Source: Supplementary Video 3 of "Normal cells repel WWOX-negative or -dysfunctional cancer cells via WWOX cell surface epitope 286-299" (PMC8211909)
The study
The authors culture cells with functional WWOX, a tumour suppressor protein, opposite cells whose WWOX is absent or dysfunctional, and study how the two populations recognise and affect each other.

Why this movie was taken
It is one of the pairings in the cell migration assay. According to the legend, human MDA-MB-435s cancer cells (dysfunctional or no WWOX) were seeded in the left chamber and wild-type mouse embryonic fibroblasts (MEF, functional WWOX) in the right chamber of a two-chamber culture insert. The sides are taken from the legend; the frames carry no cell labels. The insert, which leaves a gap of about 500 µm, was removed and the cells were imaged in RPMI with 2% serum at 37 °C and 5% CO2. Single greyscale transmitted-light view; no fluorescent marker is described for this movie. One picture every 10 min; total duration is not stated, and the small text at lower left does not appear to be a running clock. Many frames in the file are repeats. Scale bar 200 µm.

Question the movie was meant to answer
How do the cells on each side of the gap behave over time, in movement, shape and survival, when they face the other cell type?

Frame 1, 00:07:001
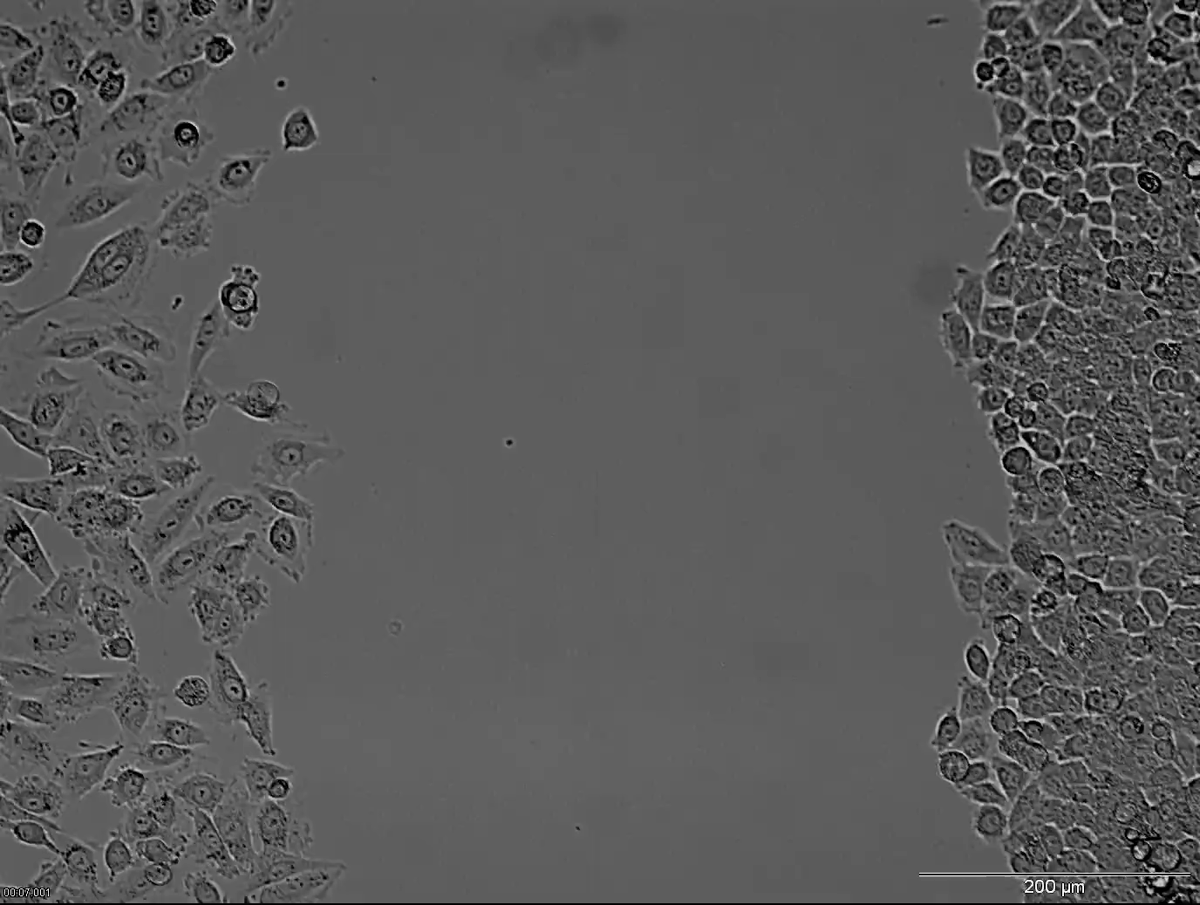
Two adherent populations face each other across a cell-free strip of about 500 µm, left by the culture insert. By the legend, WWOX-deficient MDA-MB-435s cancer cells are on the left and WWOX-functional MEFs on the right. WWOX is an adaptor with two WW domains and a short-chain dehydrogenase domain, linked in other work to stress signalling, apoptosis and migration. Normally, cells freed from neighbours on one side extend actin-driven lamellipodia, grip the substrate through integrins and crawl into the space. The low serum should limit proliferation, so closure would depend mainly on crawling. Any influence across this gap must, for now, travel by diffusible factors or perhaps long, fine protrusions; direct contact is not yet possible.

The left cells are loosely packed, mostly spread, angular or spindle-shaped, with clear nuclei and nucleoli. A few at the front already extend thin lamellae into the gap, and one sits alone ahead of it. Scattered rounded cells could be dividing, poorly attached or dying; one frame cannot say. The right cells form a crowded sheet of small, polygonal cells, with only a few edge cells spreading outward. That cobblestone packing is unusual for fibroblasts, though crowding may explain it, so identities rest on the legend. Neither side shows widespread death.

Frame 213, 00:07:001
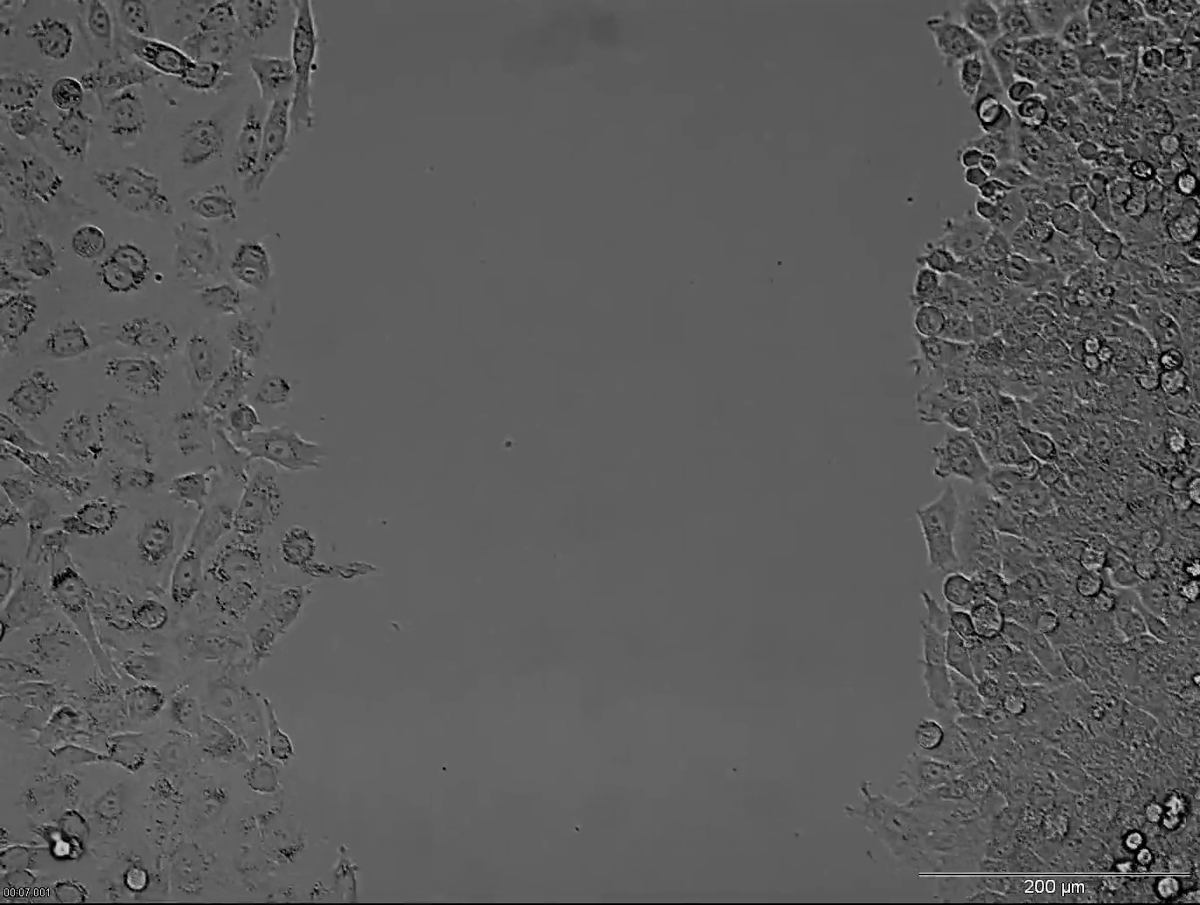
Both populations spread over this interval, but neither colonises the gap to any extent. The left cells flatten, lose their distinct outlines and fill the spaces between them, as integrin adhesions and actin probably pull them thin against the substrate; a focus change may exaggerate the fading. Their front barely moves: one leader extends a pointed process into the gap, then shortens it again, so protrusion does not become sustained travel. Dark granules now ring many left nuclei, possibly lysosomes, lipid or other vesicles, which could indicate low-serum stress.

The right sheet advances modestly, by tens of micrometres along most of its edge and about 100 µm near its lower end, where broad, ruffled lamellae lead. Its cobblestone borders blur as cells spread, which suggests that crowding explained much of the earlier packing. Bright rounded cells accumulate on this side; they could be dividing, squeezed out or dying. With the fronts still far apart, nothing here separates a cross-gap signal from intrinsic motility or low serum.

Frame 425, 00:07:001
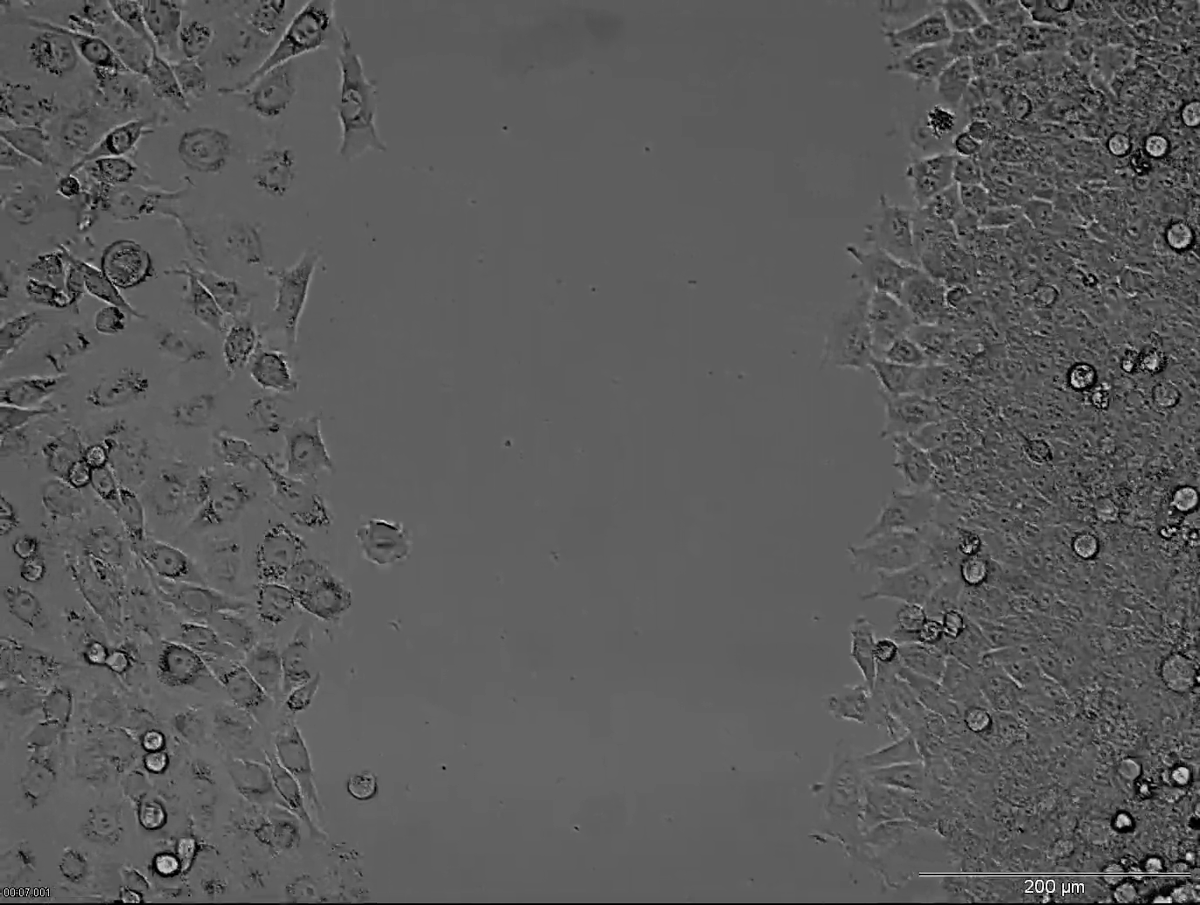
The MEF sheet advances collectively, while the cancer cells move mostly as individuals. Along most of their front the MEFs gain about 30-50 µm, and edge cells that were rounded or crowded now spread into broad lamellae while still touching the sheet behind them. Crowding and free space probably steer them outward through contact inhibition of locomotion. One MEF at the edge condenses into a dark, knobbly body and stays that way, probably dying, but its neighbours keep spreading.

The MDA-MB-435s front gains slightly less, about 25-40 µm. Its cells elongate and change neighbours, and its pointed leader holds position for most of the interval. Two single cells then leave the front. A blebbing, ruffling cell links up beside the leader, stretches away from it on a short tether and comes free. Lower down, another cell spreads from a blebbing ball into a long spindle just ahead of its neighbours, then rounds up again, so its grip on the substrate is unstable. Several bright, paired round cells look like recent daughters, so low serum may limit division less than I assumed. Perinuclear granules persist without widespread death. The fronts remain roughly 350-400 µm apart, so no contact response can be judged.

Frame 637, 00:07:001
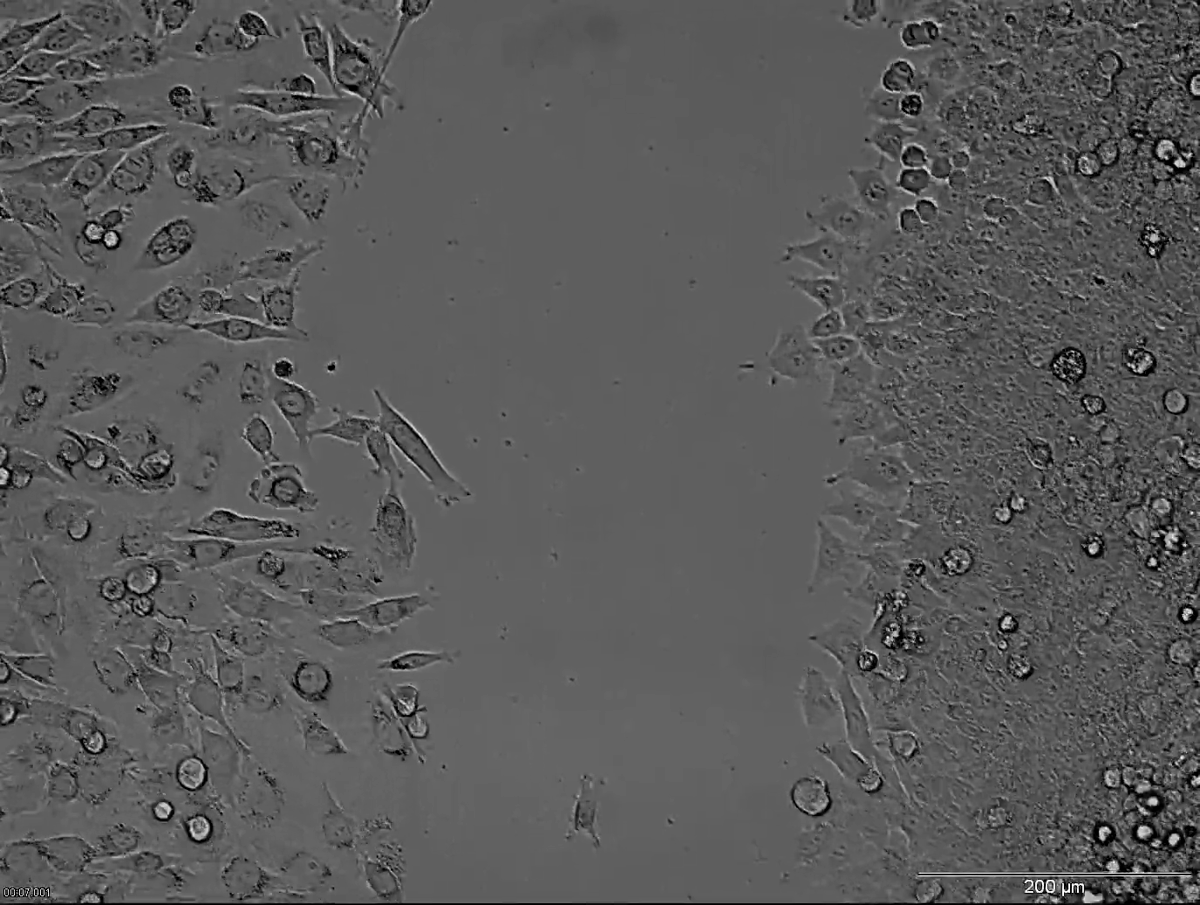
The MDA-MB-435s cells now shift from holding their edge to invading as individuals, so their front gains tens of micrometres and the imbalance in my last note narrows. More of them become polarised spindles, many near the upper front lying parallel and pointing gapward, as actin protrusion in front and myosin contraction behind would produce. The freed ruffling cell moves down along the front and becomes a long spindle. The rounded cell beside it appears to respread, and a small cell from this cluster then crosses to about mid-gap as a thin spindle before shortening and ruffling. Rounding here is therefore probably reversible rather than a step to death. Another front cell rounds up, gives two small round cells and then two adjacent spindles, so division feeds the advance; a dark, shrunken body nearby is probably a dead cell.

The MEF sheet still advances collectively, by roughly 30-40 µm through its middle, and least at its upper edge. Edge cells there round up repeatedly. Some of the spheres give way to clusters of two or three small cells that respread into the edge within a few hours, so division explains at least part of the rounding and adds cells to the front. Granular clumps behind the lower front do look like dying cells. The populations remain well apart, so a diffusible signal is possible but unproven.

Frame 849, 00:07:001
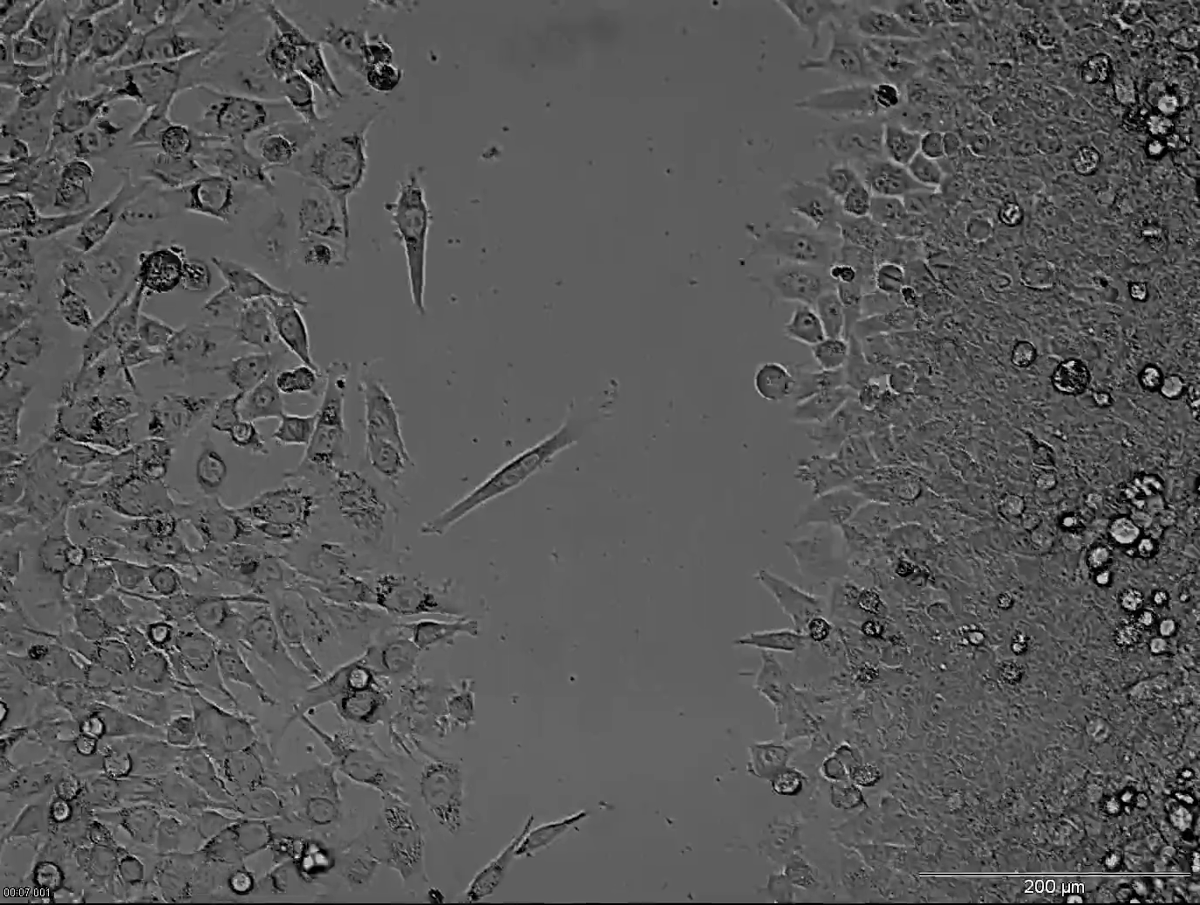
The MDA-MB-435s cells now release individual scouts while the body of their front gains only some 30 µm, mostly in its lower part. One spindle pulls away from a neighbour, stretching a thin tether behind it. Once free, it shortens and ruffles, then re-elongates with a faint lamella toward the MEFs, about 110-120 µm short of them. This suggests it rebuilt its polarity after losing its anchor. A second loner comes free of the upper front on its own tether and crawls along the front rather than across, so these cells are not all drawn toward the MEFs. The earlier mid-gap cell wanders out of view past the lower end, and late in the interval two crossing spindles come in there, possibly including it. A round, granular cell at the upper front becomes dark clumps, probably dying.

The MEF upper edge gains roughly 50 µm as cells there spread into lamellae, and the lower edge also advances, while the middle gains little. Division feeds this: a MEF at the lower front that has stayed round for about four hours pinches into two lobes, and the halves spread as two edge cells. Another smooth round MEF at the front could be the next. Bright, vesicular clumps grow deep within the sheet, probably dying or detached cells. Their distance from the cancer cells favours crowding or low serum, without excluding a diffusible signal. No contact is visible.

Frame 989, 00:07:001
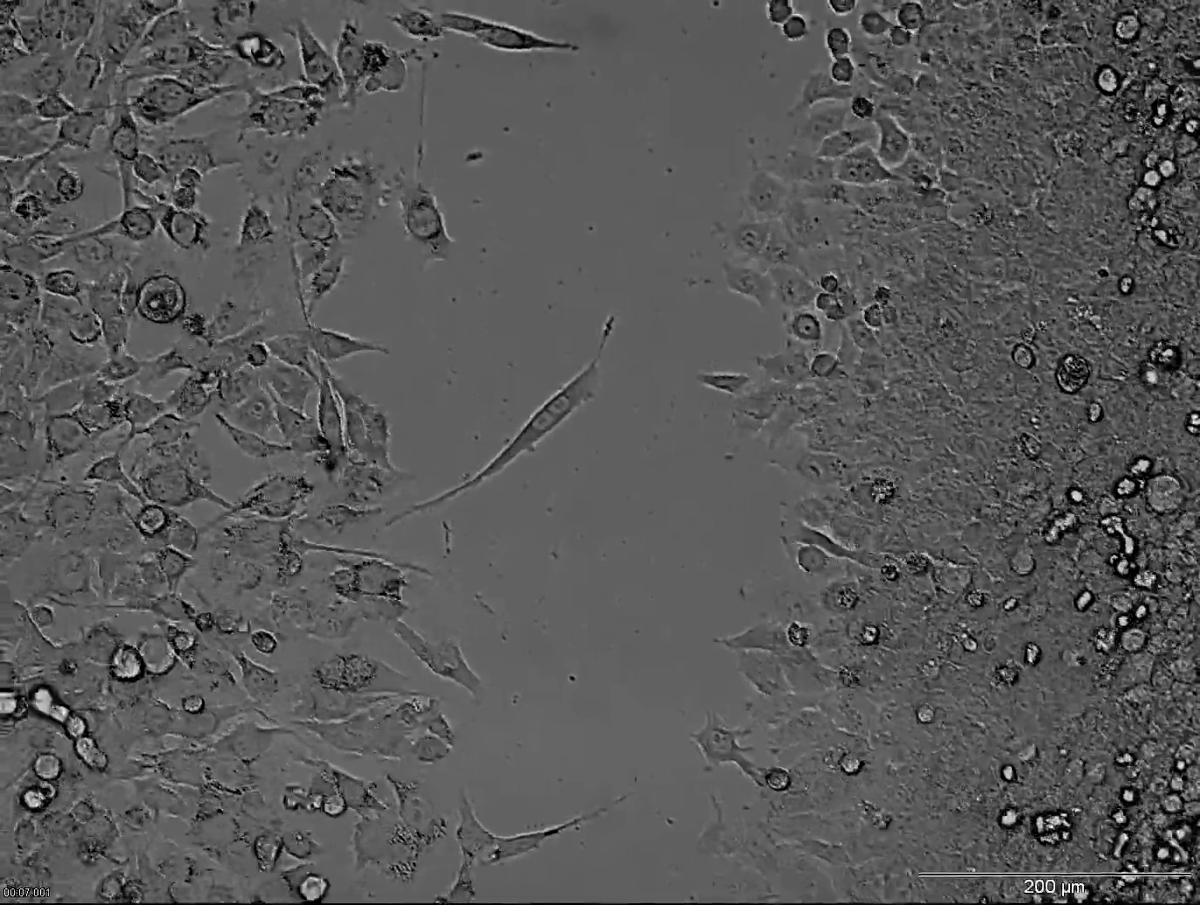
The MDA-MB-435s cells send out protrusions further than they move their bodies, and their main front hardly advances. The mid-gap scout's nucleus moves only about 50 µm while the cell stretches past 200 µm. Its thin tail reaches almost back to its own front, probably because rear adhesions release slowly, and its tip turns to run parallel to the MEF edge, still roughly 100 µm short. The upper loner compacts, re-elongates and changes shape repeatedly with little net travel. A file of spindles enters from above the field and heads across the upper gap, while the lower pair, already present, stretches to within roughly 50-60 µm of the MEFs. The granular cell at the upper front breaks into dark fragments, which fits death.

The MEF sheet gains about 35-45 µm in its upper-middle and lower parts, but little elsewhere. At its edge, spheres repeatedly give way to touching pairs that then flatten into the margin, so the MEFs are clearly dividing despite low serum. The smooth round MEF at the front is likewise replaced by spread cells, after an apparent break in the recording of at least an hour, so its fate is inferred. One large round cancer cell stays round throughout, favouring arrest, engulfment of another cell or dying over normal mitosis. Bright loose clumps now also gather among cancer cells far from the gap, so distress is not confined to the facing edges. Contact is still absent.

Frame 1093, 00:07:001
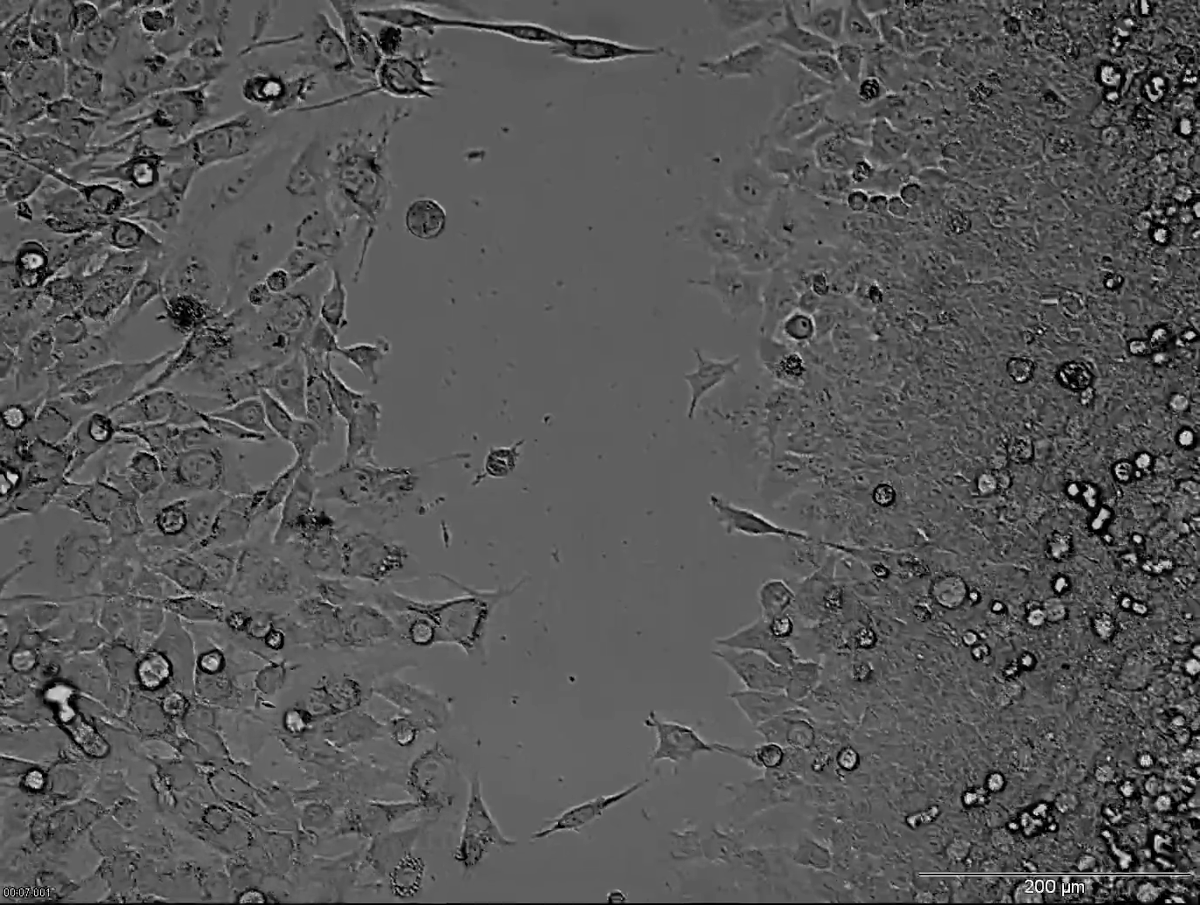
The two fronts now come nearly within reach through individual cells. The MDA-MB-435s scout fails: its body rounds up, its long processes thin and bead, then break down into fragments, leaving a small, spiky remnant. Failed adhesion or death is likelier than mitosis, since no daughters appear. The upper loner also rounds and stays round, so mitosis, arrest or dying all remain possible. The large round cancer cell flagged earlier collapses early into a dark, granular body, favouring death over arrest. Meanwhile, the upper and lower spindles advance about 60 µm.

The MEFs start to loosen from strictly collective advance. Round cells at the upper edge spread into lamellae, one mid-edge cell becomes a separate star, and two leaders draw out tails toward the sheet. The lower spindle ends roughly 20 µm from a MEF leader and the upper about 30 µm away, with no clear touch resolved. The scout collapsed without visible contact, so a diffusible signal, isolation or low serum could explain it.

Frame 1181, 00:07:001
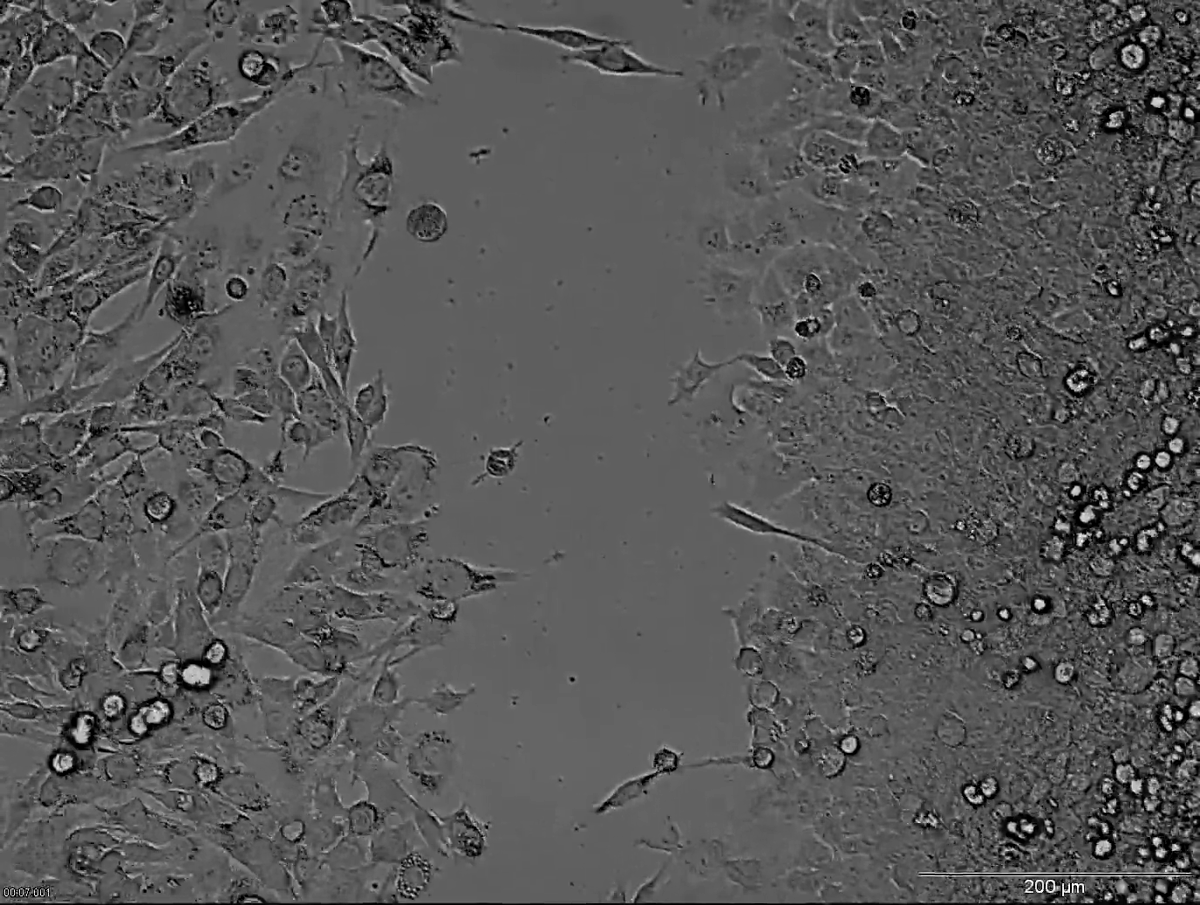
Heterotypic contact now seems to begin at one site, and the MEF involved does not keep advancing. The lower spindle, which I take to be MDA-MB-435s, closes the remaining 20 µm or so to the star-shaped MEF leader, and its tip appears to touch it. The leader stays spread for roughly an hour, then within about half an hour loses its lamellae and condenses into a small round body between the spindle tip and its own thinned tail. Collapsed adhesions or early death would fit; with no daughters, division is not shown. The body then shifts slightly toward the cancer side alongside the spindle, so the two may be attached and under tension.

MEFs behind it and along the middle edge also round up, but several of these spheres soon become touching pairs, so much of that rounding is division. The contacted cell differs in giving no pair, which makes a contact effect possible but, as one case, not proven. The upper spindles advance about 15-25 µm without a resolved touch.

The MDA-MB-435s front gains about 20 µm in its middle through broad lamellae, while a lower front cell retracts. The upper loner stays round and becomes granular, making ordinary mitosis unlikely. Bright round cells gather deep in the cancer population, again away from contact.

